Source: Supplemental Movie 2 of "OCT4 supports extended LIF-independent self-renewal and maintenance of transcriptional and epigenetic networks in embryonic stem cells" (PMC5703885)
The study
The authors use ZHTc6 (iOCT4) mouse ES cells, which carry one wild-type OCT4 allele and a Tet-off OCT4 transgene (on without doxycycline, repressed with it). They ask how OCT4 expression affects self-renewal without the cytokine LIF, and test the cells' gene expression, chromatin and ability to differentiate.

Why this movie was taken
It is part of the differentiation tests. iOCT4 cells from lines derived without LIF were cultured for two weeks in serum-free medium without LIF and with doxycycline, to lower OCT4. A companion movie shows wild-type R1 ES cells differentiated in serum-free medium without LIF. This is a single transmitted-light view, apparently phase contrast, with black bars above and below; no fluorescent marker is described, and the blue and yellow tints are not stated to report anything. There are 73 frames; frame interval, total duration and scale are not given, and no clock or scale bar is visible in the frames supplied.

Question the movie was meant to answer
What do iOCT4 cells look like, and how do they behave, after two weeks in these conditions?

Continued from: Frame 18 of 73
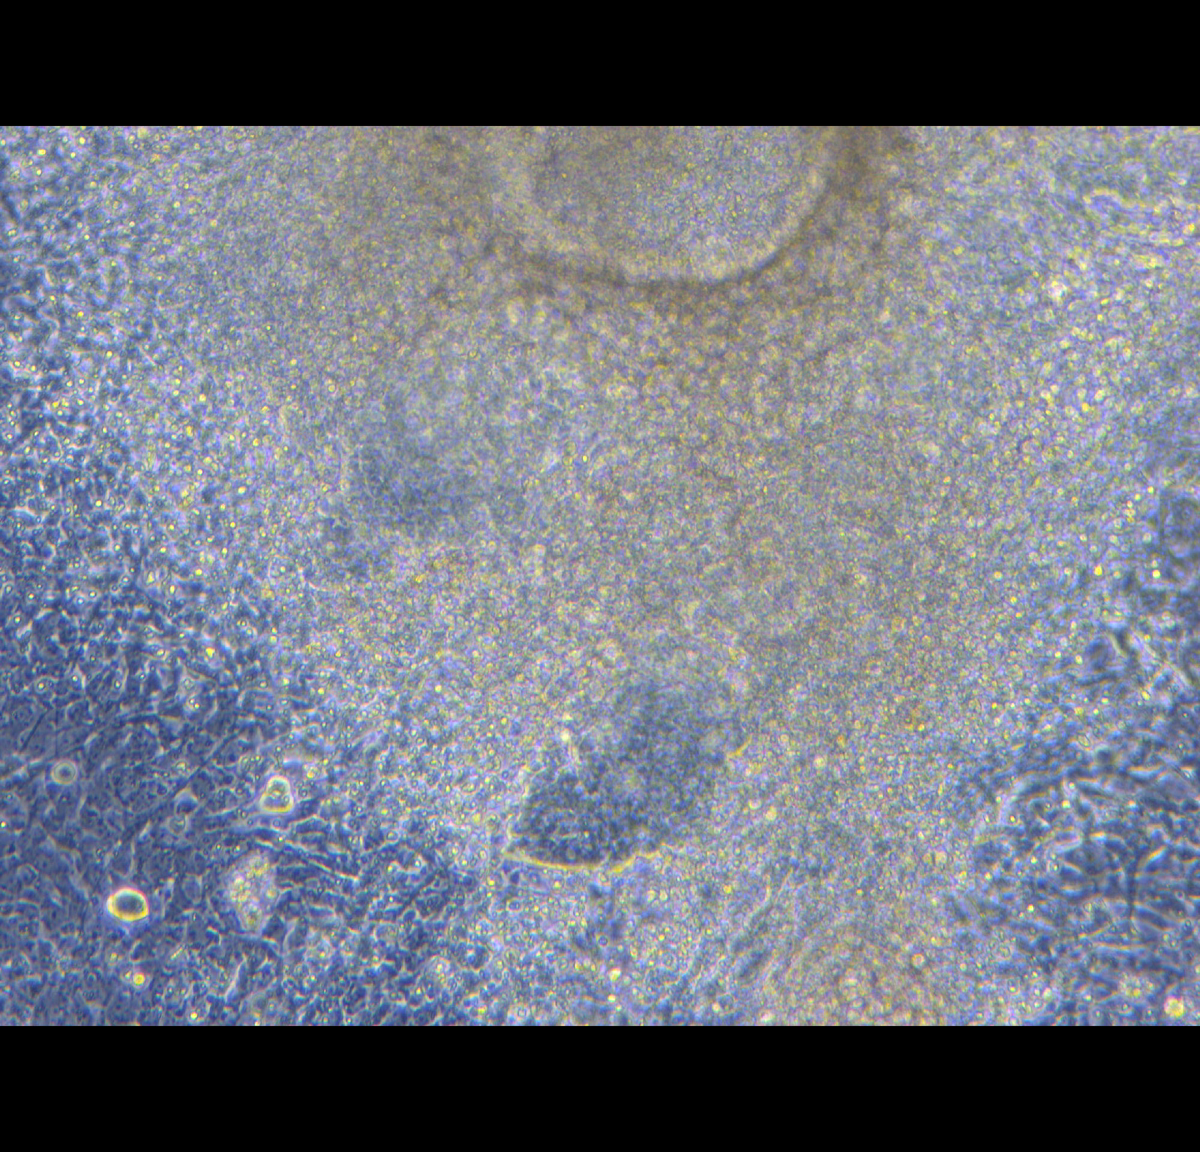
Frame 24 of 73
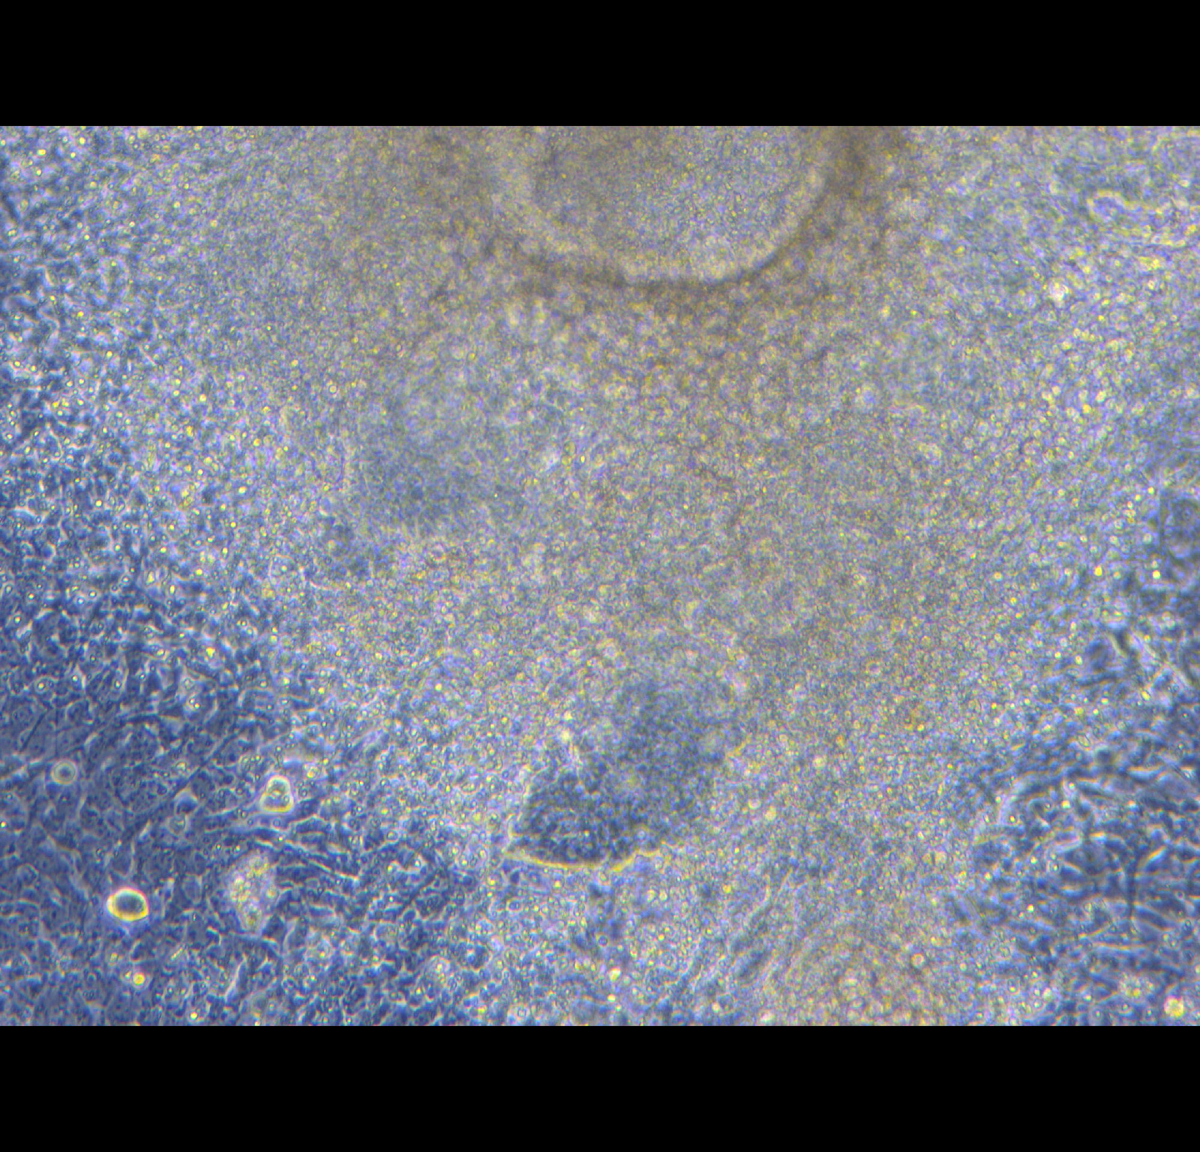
The first area contracts for a fourth time, on schedule, while the second stays silent. The second area, on the opposite flank of the rounded structure, has released by frame 19. All the tissue then rests until frame 24, when cells on either side of the darker area converge on it and the dark zone pales. The sharp-edged patch closes inward in the same frame, and the tissue between patch and darker area is stretched. The flat marginal cells stay put and the near flank of the rounded structure is pulled slightly.

Onsets in the first area at frames 2, 10, 17 and 24 are seven or eight frames apart, a spread that coarse sampling alone could produce, so this part can be called rhythmic. Probably calcium release is re-engaging actin and myosin in electrically coupled cells, which shorten at two foci and stretch the cells between. The second area did not follow this beat, so the two are not firmly coupled, or its cells were still refractory or recovering. Cardiomyocyte identity remains an inference.

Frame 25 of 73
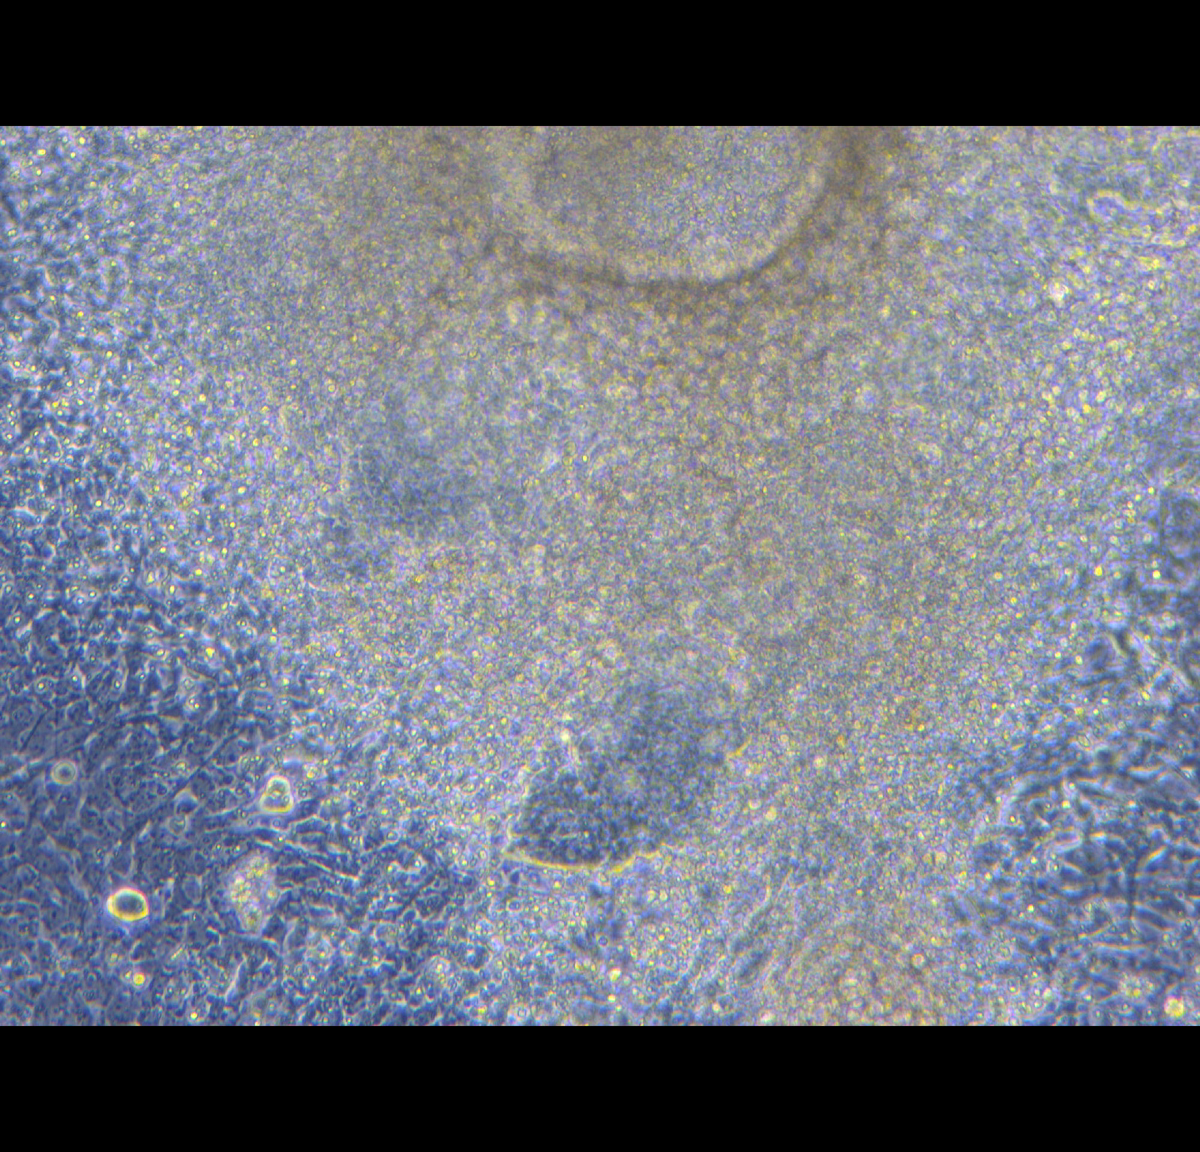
The first area relaxes within one frame step of its pull, as it did after frames 2, 10 and 17. The cells around the darker area slip back outward, its fine linear detail returns and the dark zone deepens. The sharp-edged patch reopens as its lower and outer edges move back. The second area, on the opposite flank of the rounded structure, and the flat marginal cells hold still.

A deformation that comes and goes the same way four times suggests elastic tissue pulled by a brief internal force. If these are cardiomyocytes, calcium is probably being pumped back into stores, actin and myosin are disengaging, and the stretched tissue between the two foci and the matrix is restoring the shape. Patch and darker area release within the same frame step, which fits a common trigger passed quickly between them. One frame per pull is too coarse to compare the speeds of shortening and relaxation, and cardiac identity remains unproven.

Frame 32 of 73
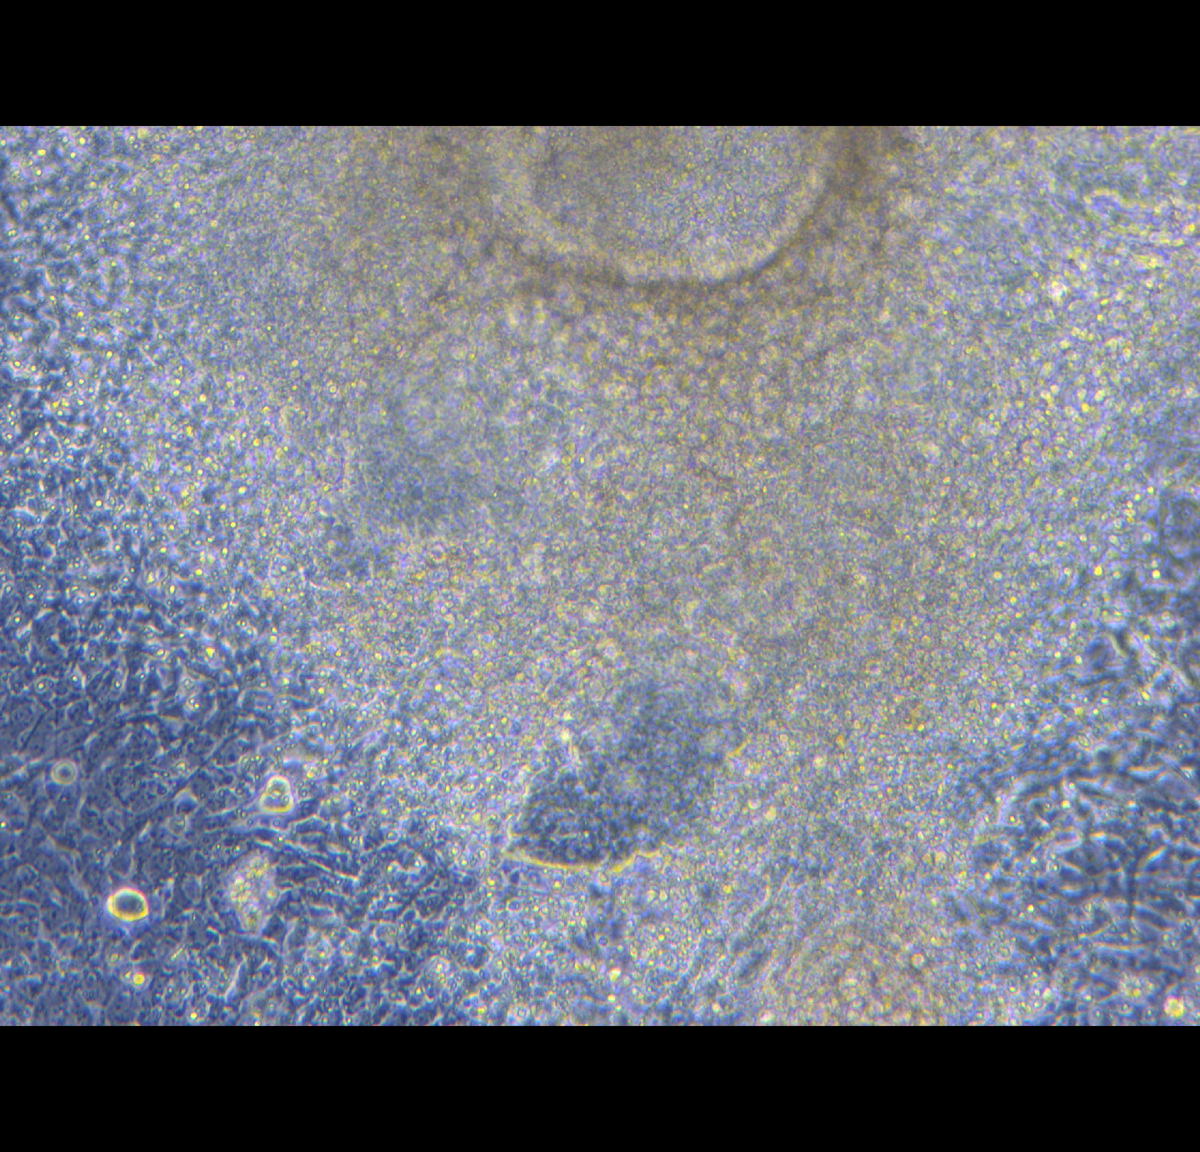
Both contracting areas pull at frame 32, and their order has changed. The first area rests through frame 31; the second, on the opposite flank of the rounded structure, has already begun a small inward shift from the outer margin by then. At frame 32 the second area is fully drawn in, cells on both sides of the darker area converge on it, and the sharp-edged patch closes a little. The near flank of the rounded structure is tugged toward the darker area, and flat marginal cells stay put.

The first area's onsets, at frames 2, 10, 17, 24 and 32, are seven or eight frames apart. The second area's full pulls, at 5, 18 and 32, are 13 or 14 apart, about half the rate. The first area led at frame 17 but the second leads now, so neither simply drives the other. Two separate groups of pacemaker-like cells, each triggering calcium release in its own coupled neighbours, fit best; connected cardiomyocyte clusters are known to synchronise (PMC8178324), so the electrical link here is probably weak or absent. Spontaneously beating cardiomyocytes are the leading explanation, which would mean these OCT4-lowered cells can form mesodermal tissue. Markers are needed.

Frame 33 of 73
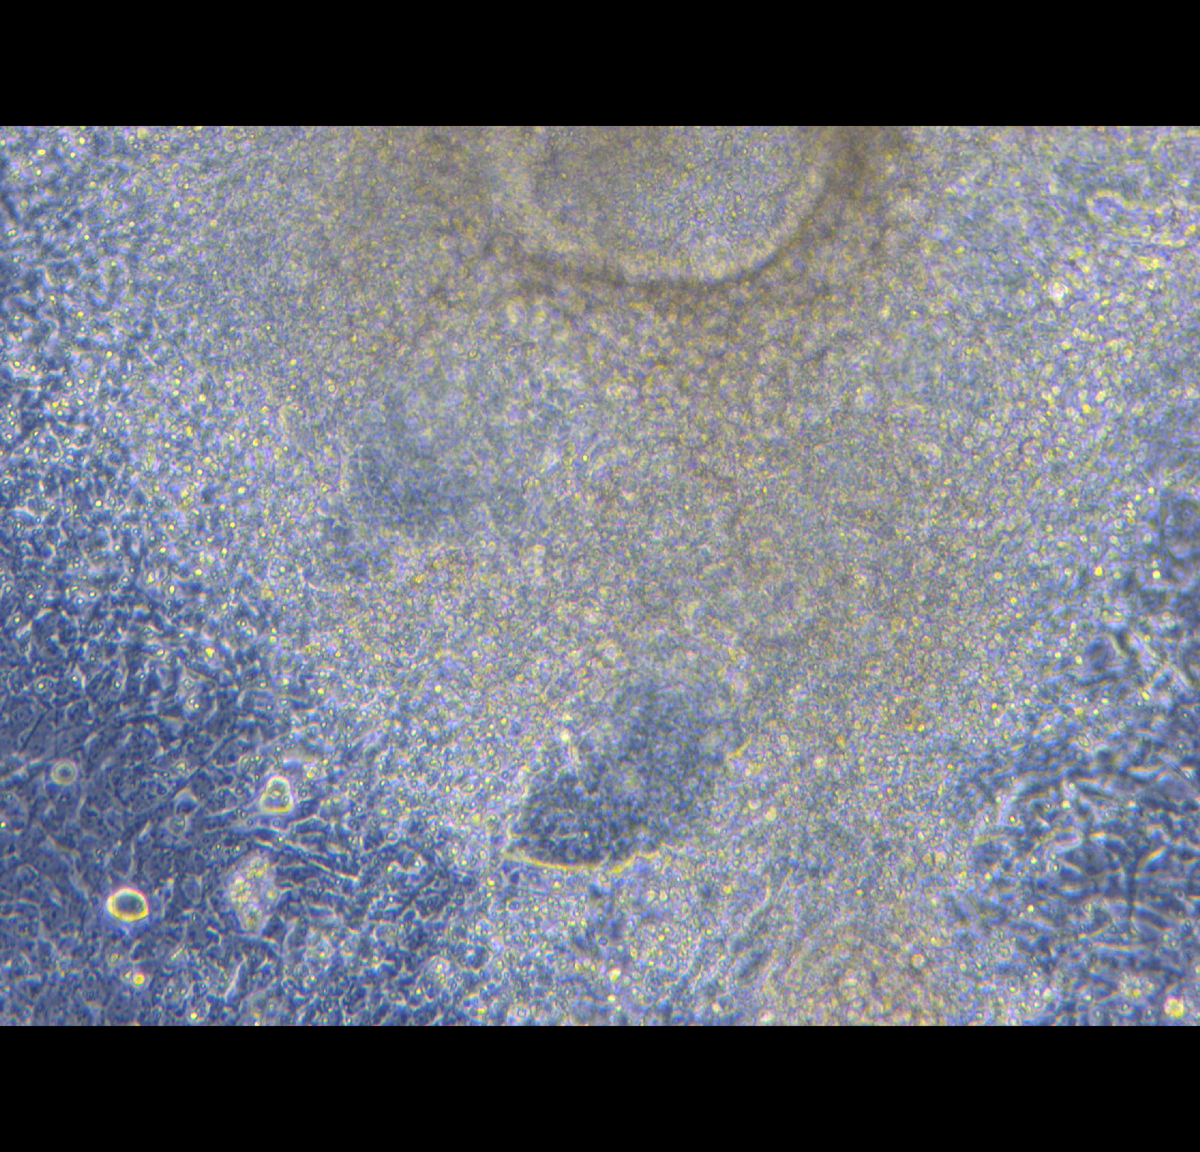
Both contracting areas let go together, one frame step after their pulls. Around the darker area the cells slip outward to rest, fine linear detail returns and the dark zone deepens; the sharp-edged patch reopens. The second area, on the opposite flank of the rounded structure, slides back toward the outer margin and is nearly at rest. The near flank of the rounded structure returns to its place, and the flat marginal cells hold still.

The same sequence, repeated five times in the first area, suggests a stable group of cells activated together, each time pulling against elastic surroundings. In cardiomyocytes, gap junctions would spread the trigger within a group, and calcium reuptake would then release actin and myosin at nearly the same time. The simultaneous release in the two areas need not mean a shared trigger, since their pulls overlapped this time by only about a frame and their earlier pulls did not coincide. The visible deformation fills little of each cycle, so rest dominates. Real beat rate and cardiac identity remain unproven.

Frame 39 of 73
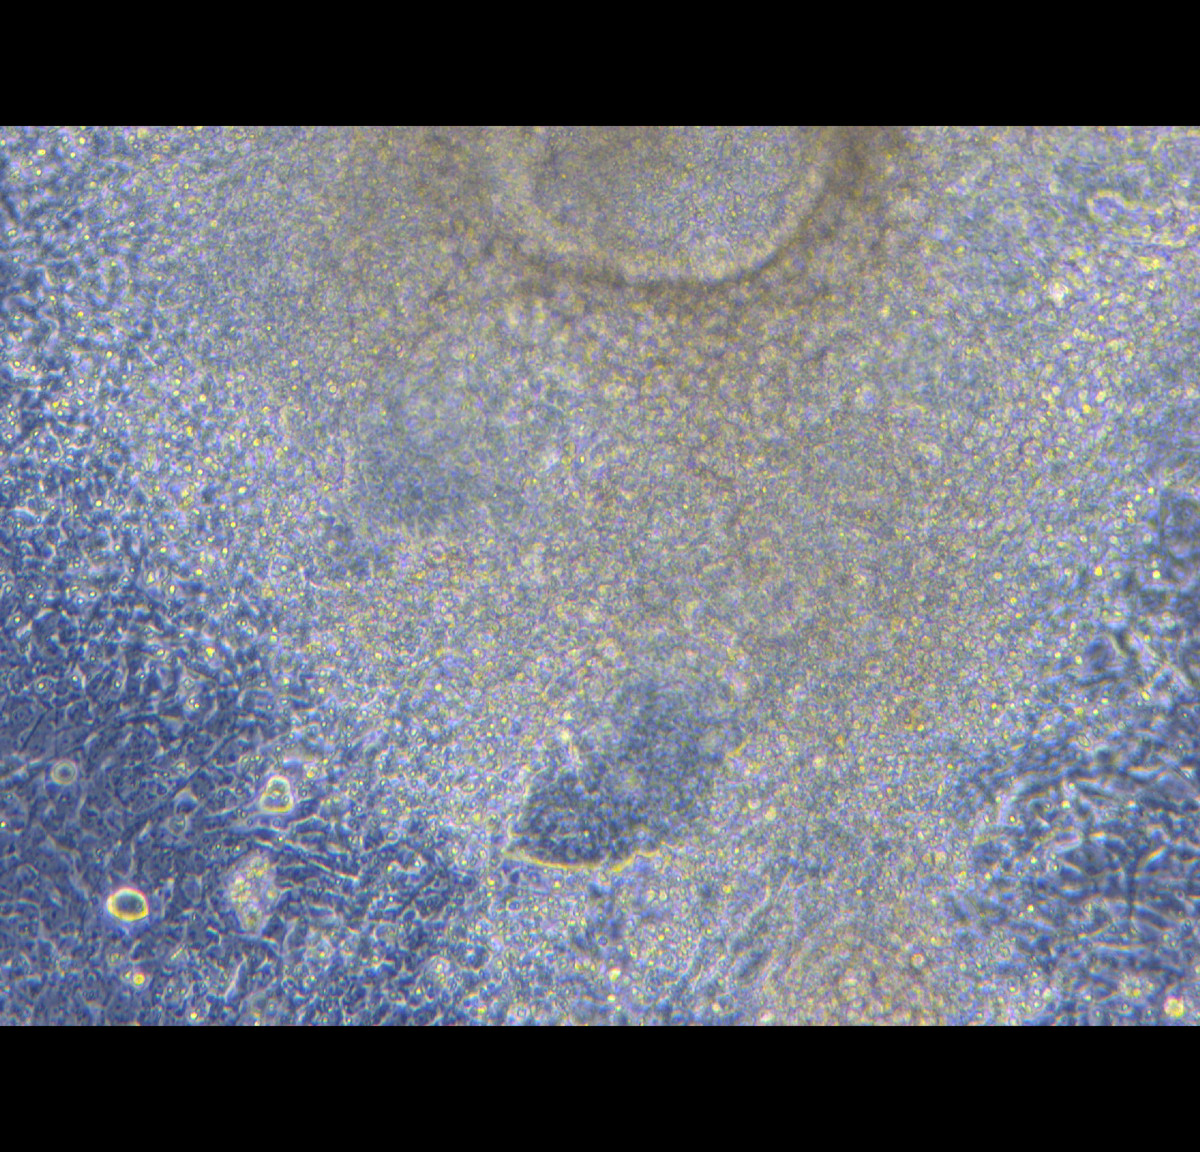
The first area contracts for a sixth time after a full rest, and its cycle is regular enough to call beating. The cells hold still from frame 34 through frame 38. At frame 39 those on both sides of the darker area converge on it, the dark zone pales, and the sharp-edged patch closes slightly. The near flank of the rounded structure is tugged toward the pull. The flat marginal cells and the second area, on the opposite flank of the rounded structure, do not move.

Onsets at frames 2, 10, 17, 24, 32 and 39 are eight, seven, seven, eight and seven frames apart, a spread that coarse sampling alone could produce. Pacemaker-like cells probably set this timing, each recovering and slowly depolarising before calcium release re-engages actin and myosin across the coupled group. The second area has again skipped a beat of the first, as at frame 24, so it runs at about half the pace. Spontaneously beating cardiomyocytes fit best, but lineage markers are still needed.

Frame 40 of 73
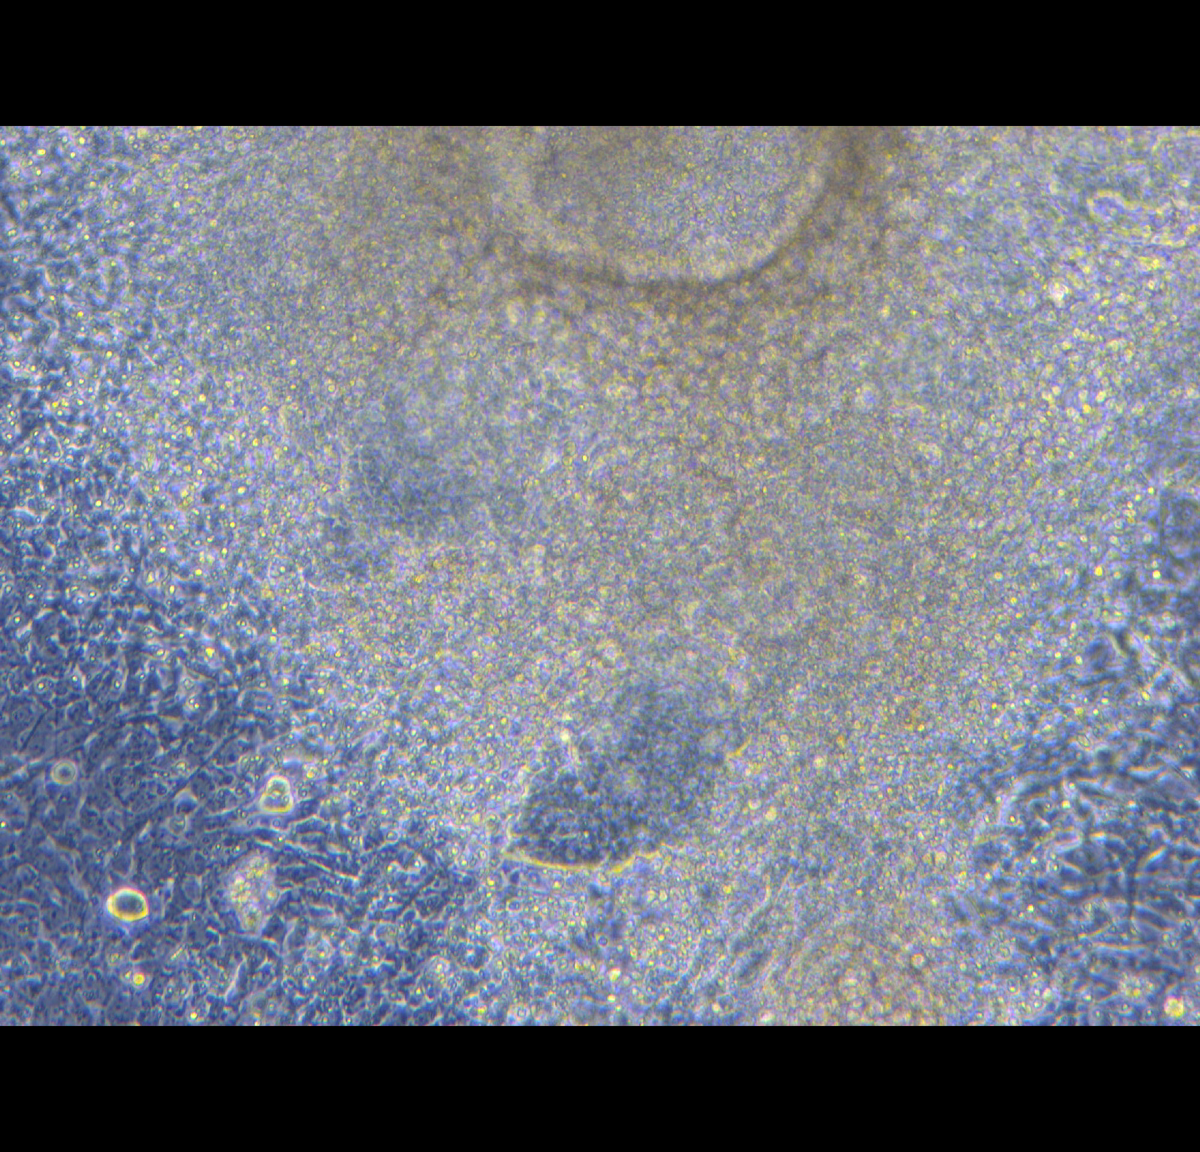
The first area relaxes again, one frame step after its pull, and the directions show where its force comes from. The cells between the darker area and the sharp-edged patch slip back toward the patch and the flat-cell margin, while those on the side of the rounded structure move the opposite way, back toward that structure. The patch's edges ease outward. The second area and the flat marginal cells hold still.

Release that spreads outward on every side means the pull had converged on the darker area and the paler zone beside it, so the shortening cells probably lie there. The patch makes a second focus, since its own edges close toward its middle. The tissue between the two foci is drawn out with each beat and returns, so it probably acts as a passive elastic link. As calcium falls and actin and myosin disengage, this stretched tissue and the matrix would pull everything back. One frame per phase is too coarse to compare the speeds of shortening and relaxation, and cardiac identity still rests on behaviour alone.

